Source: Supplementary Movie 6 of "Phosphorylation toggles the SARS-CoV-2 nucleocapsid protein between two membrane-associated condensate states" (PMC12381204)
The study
The authors rebuild condensates in vitro from purified N, unmodified or phosphorylated by the kinases SRPK1 and GSK-3β (pN), mixed with viral RNA fragments. They test how these droplets behave at the membrane of giant unilamellar vesicles (GUVs) that carry no viral protein, an Nsp3 fragment or an M (Membrane protein) fragment. There are no cells.

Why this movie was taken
It is the pN with M fragment case of that comparison. Condensates of pN (40 µM) and RNA 1-1000 (300 nM, the first 1000 bases of the genome) surround a GUV at the centre of the field. The GUV is coated with a His- and GFP-tagged M fragment (residues 104-222), tethered through Ni-NTA lipids. Optical tweezers hold condensates, bring them to the GUV surface and then try to move them away. Single greyscale widefield view; no fluorescence colour is shown. Taken at 2 frames per second; printed clock 00:00 to 04:36 (read as min:s). Scale bar 20 µm.

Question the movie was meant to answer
What, if anything, happens to the condensates and to the GUV when they are brought into contact and then pulled?

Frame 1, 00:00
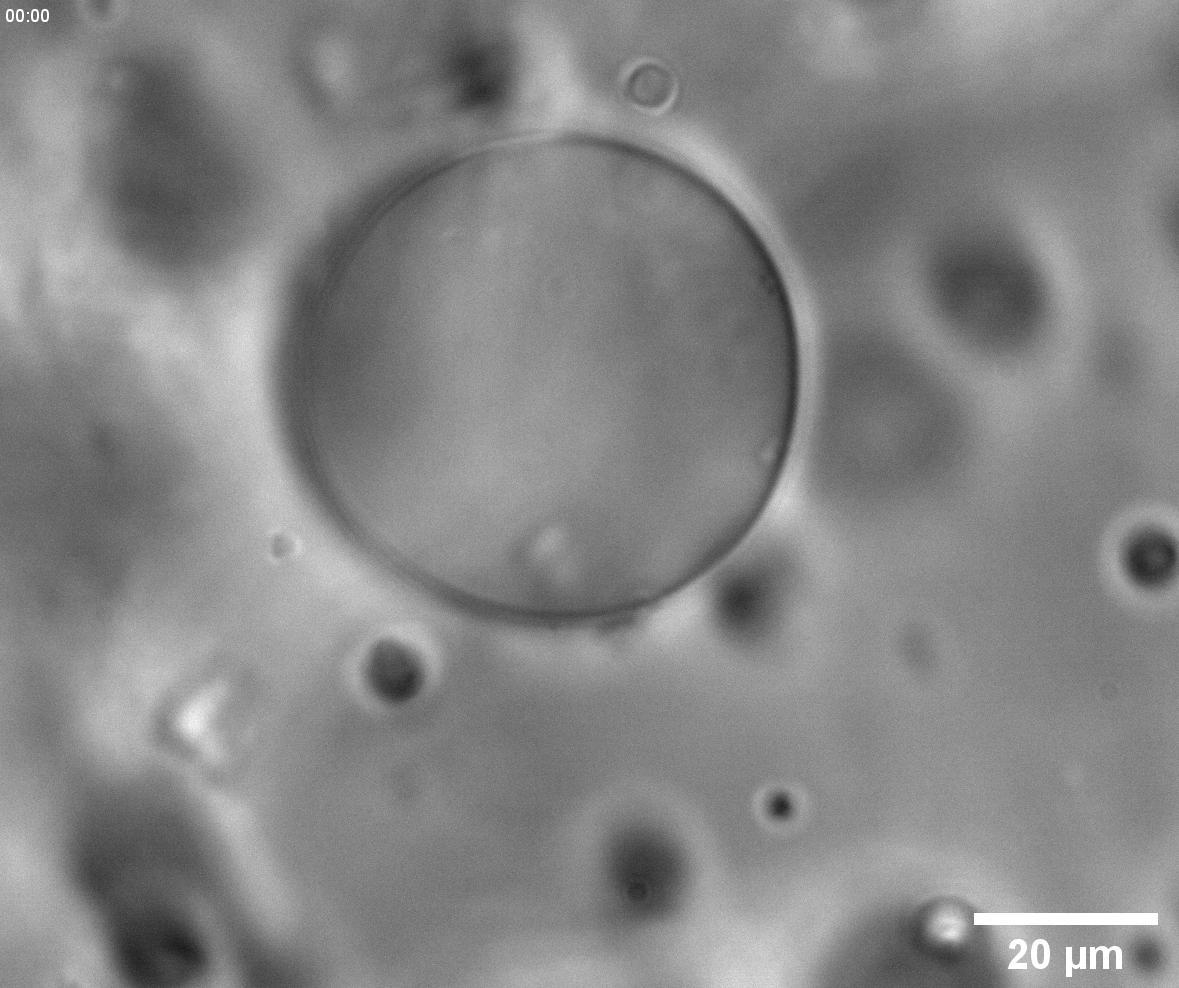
This is a stripped-down model of coronavirus assembly, in which N protein bound to viral RNA meets a membrane displaying part of M. In infected cells, N packages the genome, and the cytosolic C-terminal domain of M is known to bind N and recruit it to budding sites. Phosphorylation of N's serine/arginine-rich linker is known from other work to weaken its interactions and make its condensates more fluid, a state linked to RNA synthesis rather than packaging. Here pN and RNA form the droplets, and the M fragment tethered to the GUV's outer surface stands in for the cytosolic face. Pushing and pulling droplets will test whether they ignore the membrane, stick to it, wet it or deform it.

At the start the GUV, about 55 µm across, is nearly spherical with a smooth, continuous rim, so no droplet is visibly bending it. Condensates a few micrometres wide, seen by refractive contrast, are mostly separate and rounded, as surface tension would make them. The in-focus droplet below the vesicle is clear of the membrane. A defocused one at the lower right lies close, but contact cannot be judged. Small material along the lower rim may already be attached, though its identity is uncertain.

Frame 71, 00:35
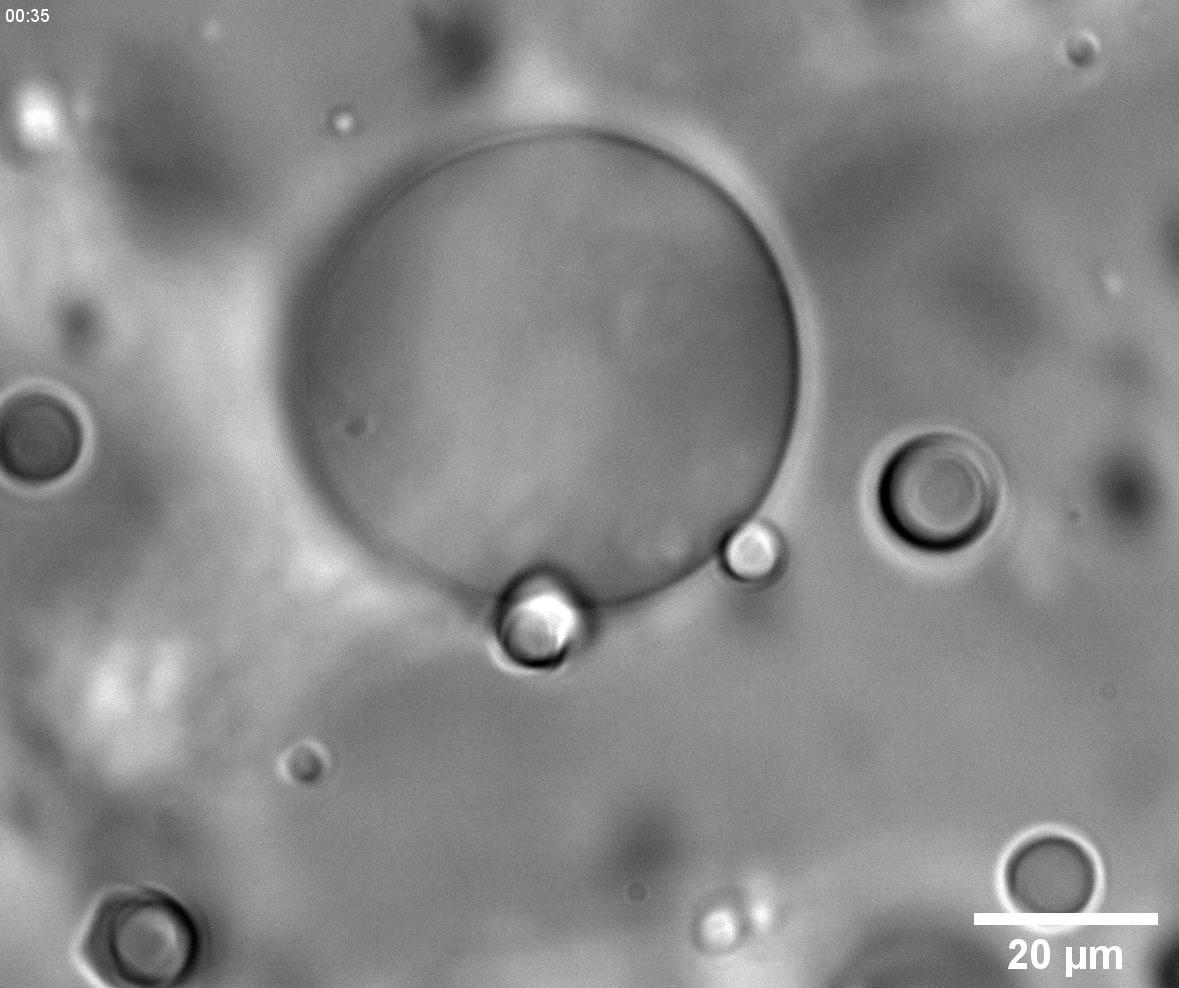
The first pulls already show that pN-RNA condensates can touch the M-coated membrane and come off again within seconds. A droplet roughly 9 µm wide is carried onto the lower rim at 00:16, is withdrawn by 00:18 to leave a gap of about 12 µm, and is back at 00:19. Its path reverses while free droplets drift steadily past, so a trap must be moving it. A smaller droplet waits just off the lower right rim, touches it at 00:22, and is probably the same one that loops well clear between 00:23 and 00:25, touches again at 00:26, leaves once more and returns at 00:28.

Neither droplet pulls out a visible tether or leaves a dent, so a contact of about a second builds no bond that the trap cannot break. Any pN-M attachment is therefore weak or slow to form. Longer contact may differ: both droplets now stay on the rim through 00:35, where binding and trapping look alike. They remain compact, with no spreading, and the GUV keeps its round outline. The lower droplet shows a dark cap toward the lumen at each contact, from local indentation or overlap in depth.

On its second approach the lower droplet meets the droplet that had lain below the vesicle, which then appears as a dark part of its outer side. That droplet was probably drawn into the same trap, stacked or fusing.

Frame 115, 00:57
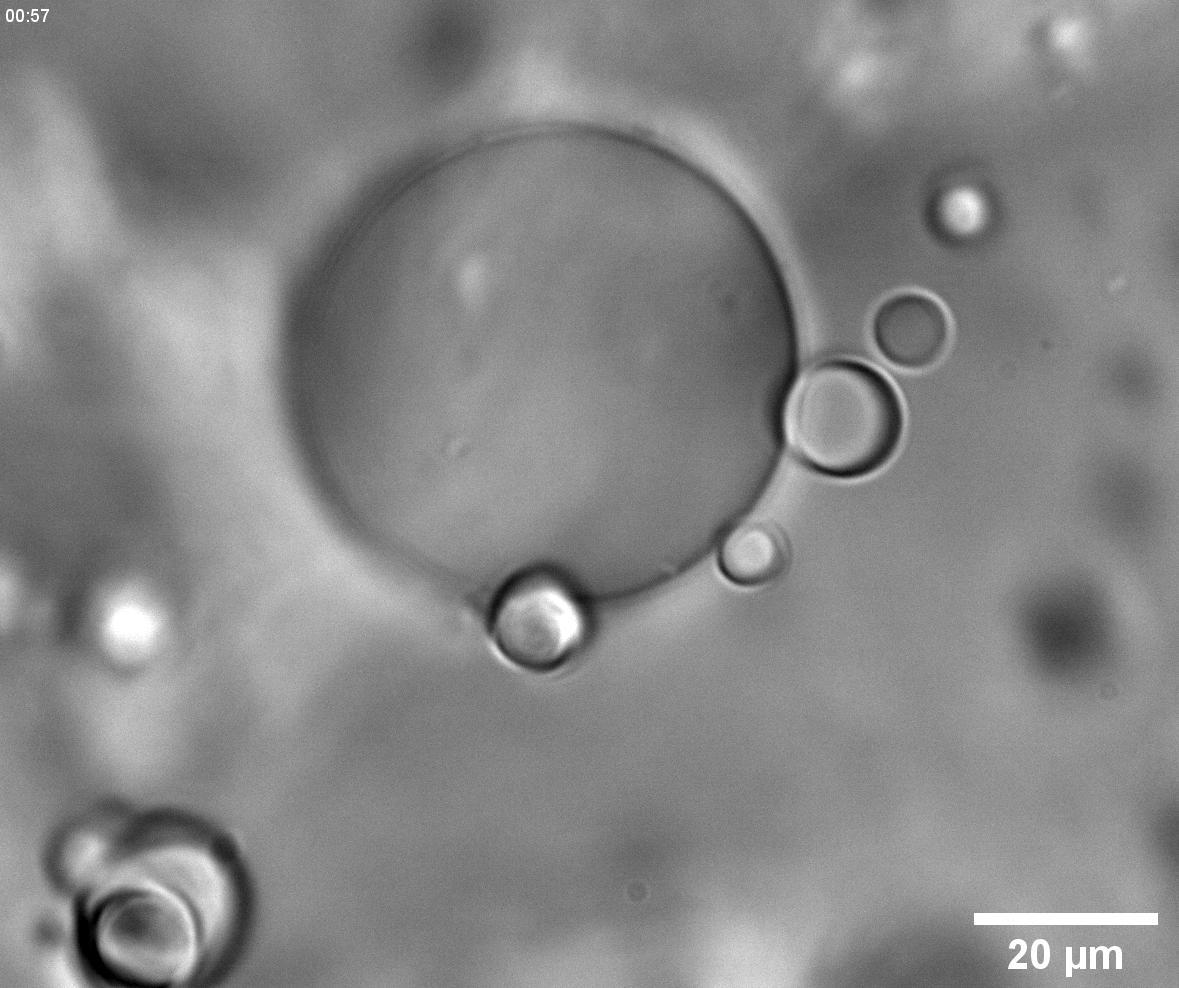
A third, larger pN-RNA condensate has joined the M-coated membrane. A droplet about 13 µm wide, clear of the vesicle at 00:35, reaches its right flank by 00:38, probably carried there by the tweezers, and stays through 00:57. The two earlier droplets also keep their places while free condensates drift past. Those two came off easily after about a second of contact; now all three rest on the membrane for 19 s or more, which gives slower pN-M binding time to build. Multiple traps could still hold them, so only a new pull will show whether contact time matters.

The large droplet's inner edge sits roughly 1 µm inside the vesicle's expected outline, with a dark rim at the contact. The membrane has probably yielded locally, either bending along an adhesive interface or being pressed inward by the trap, though overlap in depth would look similar. The droplet remains nearly round and does not visibly spread over 19 s, which suggests partial wetting at most: its own surface tension and the membrane's tension probably limit any gain from pN-M binding. Away from the contacts, the GUV keeps its smooth, round shape.

Far from the vesicle, at the lower left, a body that has held its place since about 00:23 gains a second, larger droplet between about 00:40 and 00:44. A trap is probably collecting condensates there.

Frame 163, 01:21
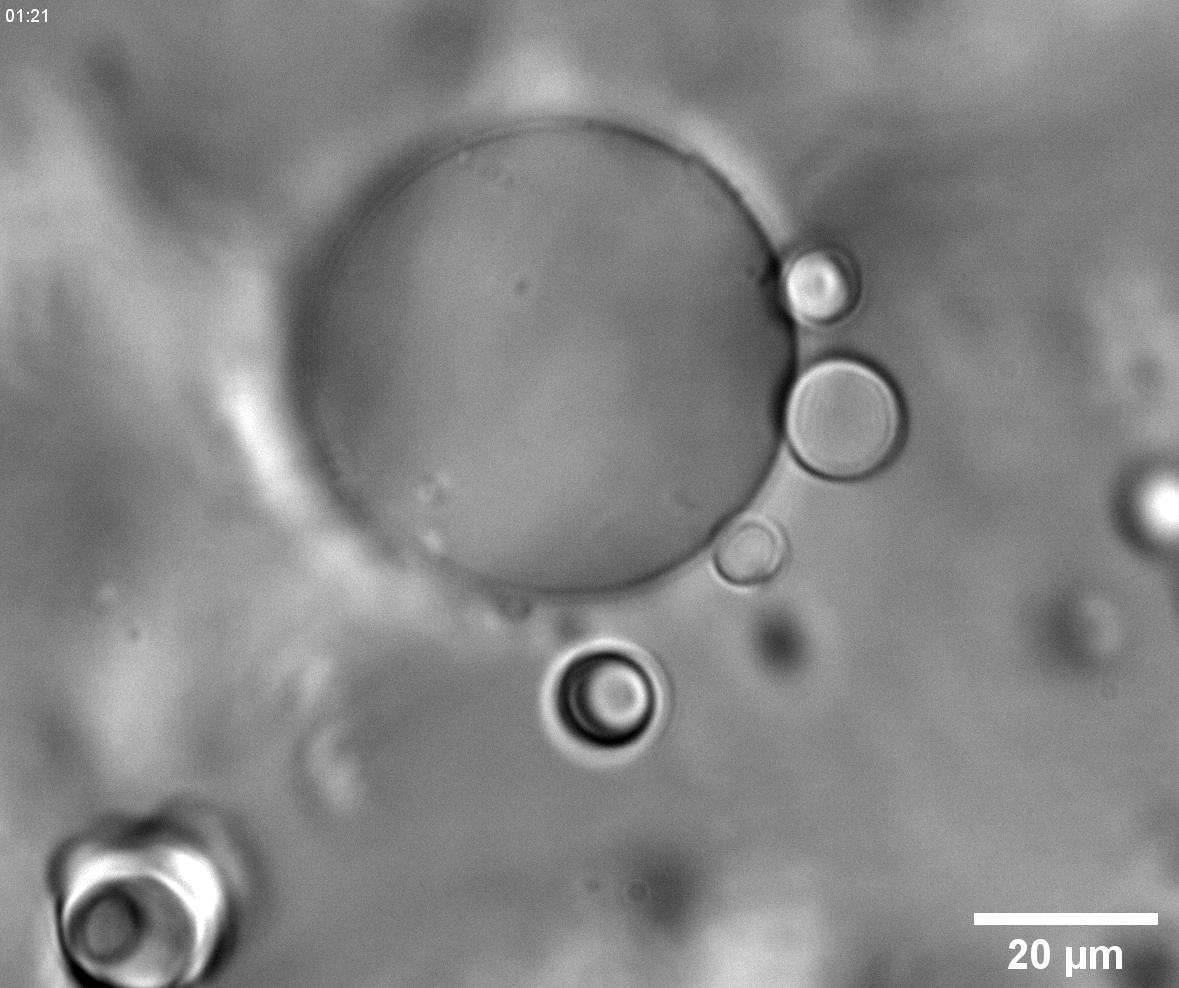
PN-RNA condensates come off the M-coated membrane after longer contact, so time has not locked them on. A new droplet about 7 µm wide reaches the upper right flank by 00:58. It is lifted clear at 01:05-01:07, returns at 01:08, is lifted again at 01:12-01:13 and is back at 01:14. The lower droplet, after nearly a minute on the rim, leaves at 01:18, lies roughly 15 µm off by 01:20, and by 01:21 is already approaching again, about 6 µm away. Such rapid reversals identify tweezer movement.

Neither droplet draws out a visible membrane tether, and the bare membrane regains its smooth arc. The lower droplet's dark cap was therefore reversible indentation or depth overlap, not lasting wetting. A few dark specks remain near the rim where it had been, so a slight residue is possible. Little or no pN-M adhesion would explain this, but without fluorescence, M density at these spots is unknown. The largest droplet and the small lower right one keep their places.

Both moved condensates also seem to gain material at the rim. A drifting droplet vanishes into the lower one at 01:12-01:14 and another into the upper one at 01:16, each host brightening as it does so. Capture, by the trap or by fusion between fluid droplets, does not depend on M.

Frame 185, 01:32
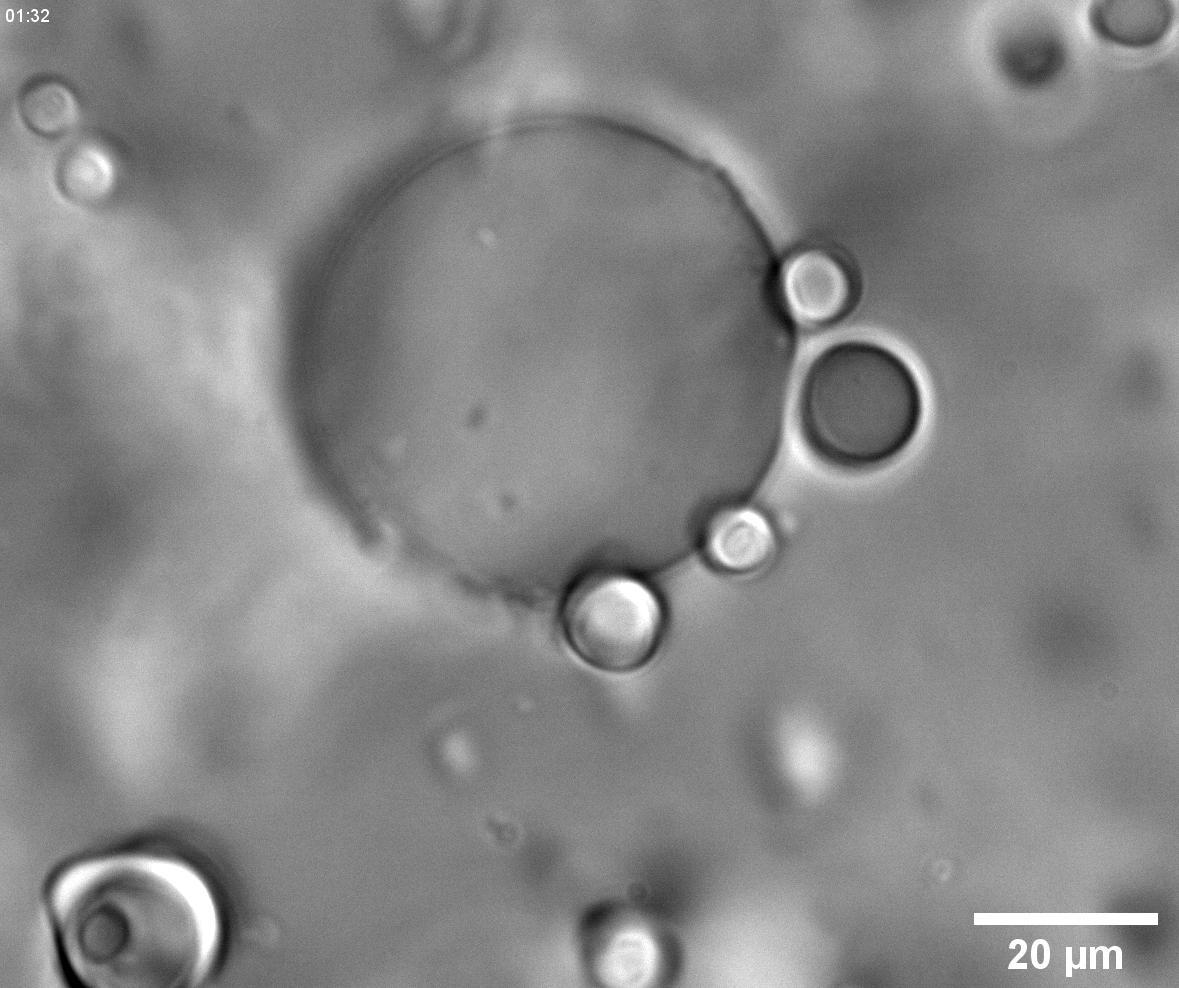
The pulls reach two more pN-RNA condensates, including the largest, which had not been tested before. The lower droplet is back on the rim by 01:23, its dark cap returning at once, so the cap follows contact or overlap in depth rather than slow wetting. The small lower right droplet, after almost a minute on the rim, lies roughly 10 µm off by 01:26, and what is probably the same droplet is back at 01:28. Just before this, a dark drifting droplet meets it at 01:22-01:23 and then appears within its outline, so it probably captured material while at the membrane. The largest, still in contact at 01:30, has shifted outward by 01:32, leaving a narrow gap. Its reversed contrast suggests it also changed depth, so the in-plane gap is only part of the movement.

Nearly a minute of contact therefore did not lock the largest droplet in place. The flank's dark contact zone is gone and the rim is smooth, with no visible tether or residue there, as expected if the membrane was elastically indented and any pN-M attachment was weak or reversible. The upper right droplet stays put.

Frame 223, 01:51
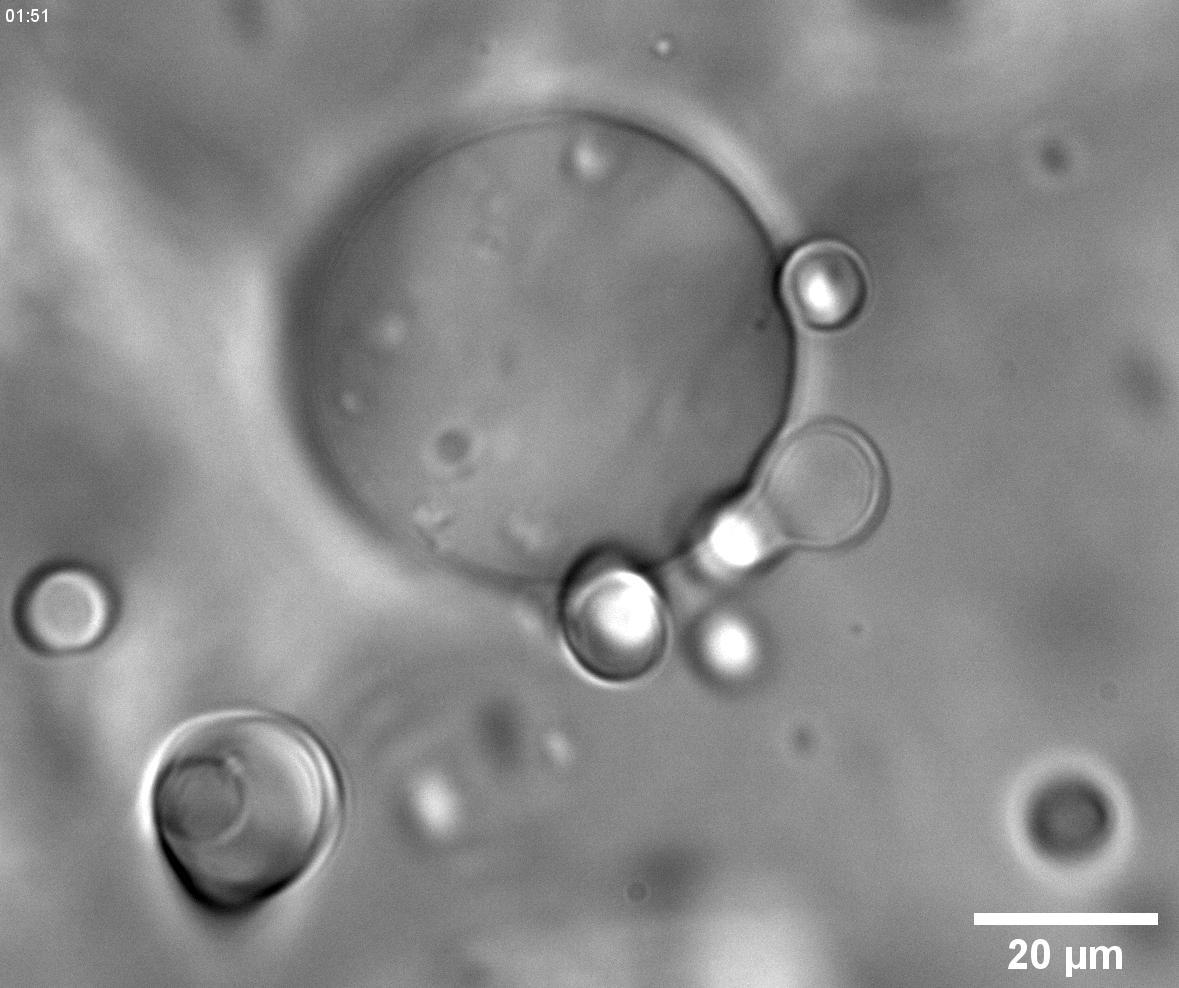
Two pN-RNA condensates become joined at the M-coated membrane and resist being pulled apart, which shows that they stick to each other more firmly than to the vesicle. After leaving the flank, the largest droplet meets the small lower right one by 01:34 and overlaps it until about 01:39. By 01:40 the two sit side by side with a flattened interface. When the large droplet is moved back up the rim at 01:41-01:42, the pair does not part: it draws out into a chain nearly 30 µm long with a neck only about 3 µm wide. As the two are brought together again, the neck thickens to about 7 µm by 01:46 and lasts through 01:51. A stretched liquid bridge fits, so coalescence has probably begun, held up by separate traps or high viscosity. A neck of drawn-out membrane is less likely but not excluded.

The largest droplet again touches the vesicle, so contact is reversible. Other droplets gain material too: a defocused one drifts into the lower droplet's outer side at 01:39-01:41, after which that droplet is longer, and another reaches the upper right droplet at about 01:47, which widens from roughly 7 to 9 µm. Elsewhere the GUV stays round and shows no broad wetting. Fusion among condensates therefore goes on without visible binding to M.

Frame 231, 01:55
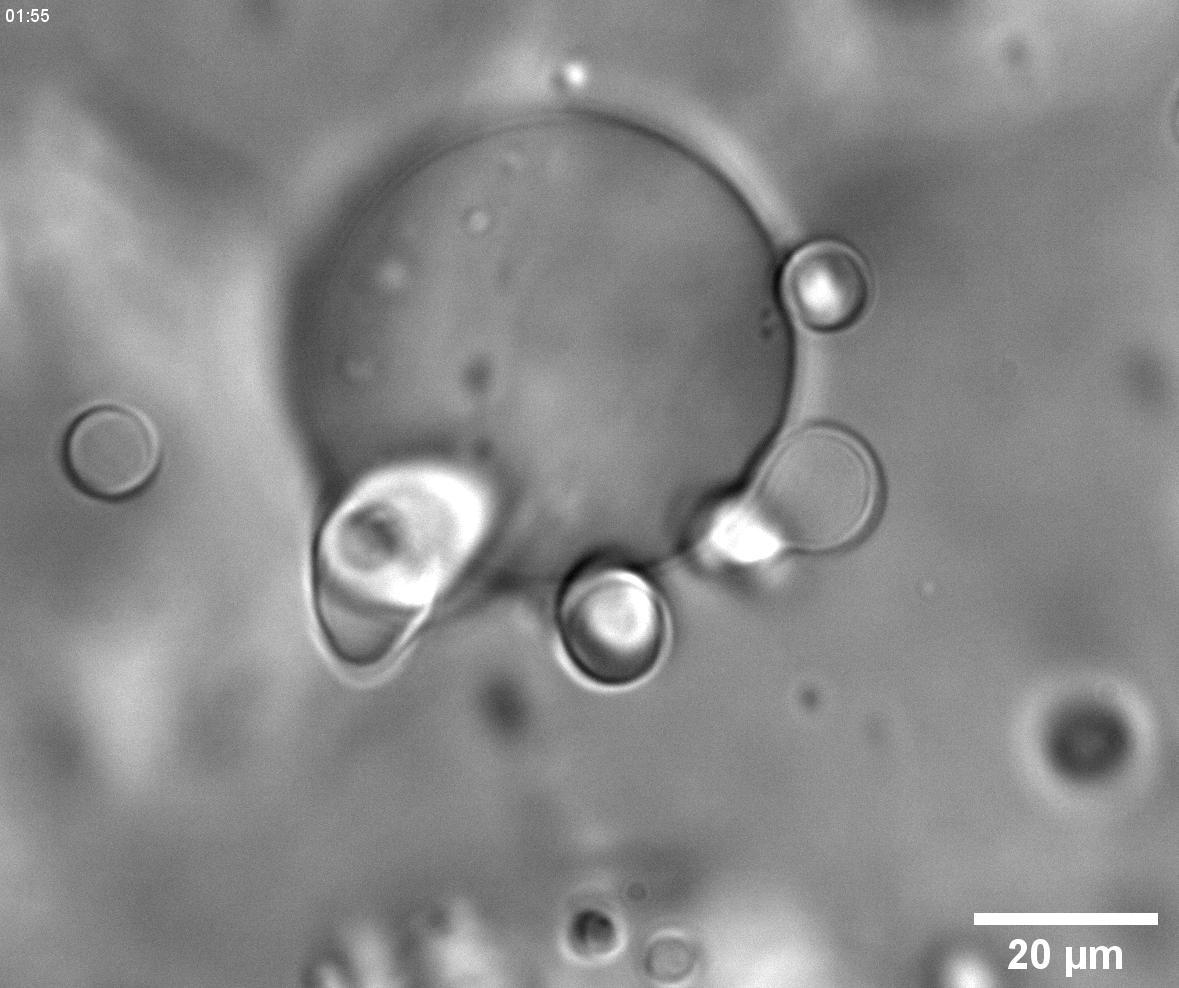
The body that had been held at the lower left is now brought to the M-coated GUV as a large composite of pN-RNA condensates. It kept its place there from about 00:23 while several droplets joined it one after another, and by 01:51 it was about 20 µm across with a 10 µm round inclusion. A trap that collects passing condensates explains this history, and also why the body now crosses the fluid faster than neighbouring free droplets, reaches the lower left rim at about 01:52 and stops while those droplets keep drifting.

By 01:54 its outline has become a pear, with a bright, strongly refracting part over the GUV and a clear, thin-edged pouch outside. A tapered end was already present at 01:51, so the pouch is probably a lobe of a partly merged stack that turned to show its side on arrival; stretching by the trap would also fit. It barely changes in the last second, so there is no sign of spreading along the GUV.

Near the neck, a free droplet runs into the small lower right condensate and largely disappears into it by 01:55, leaving it broader, so the joined pair is still collecting material. The other contacts hold.

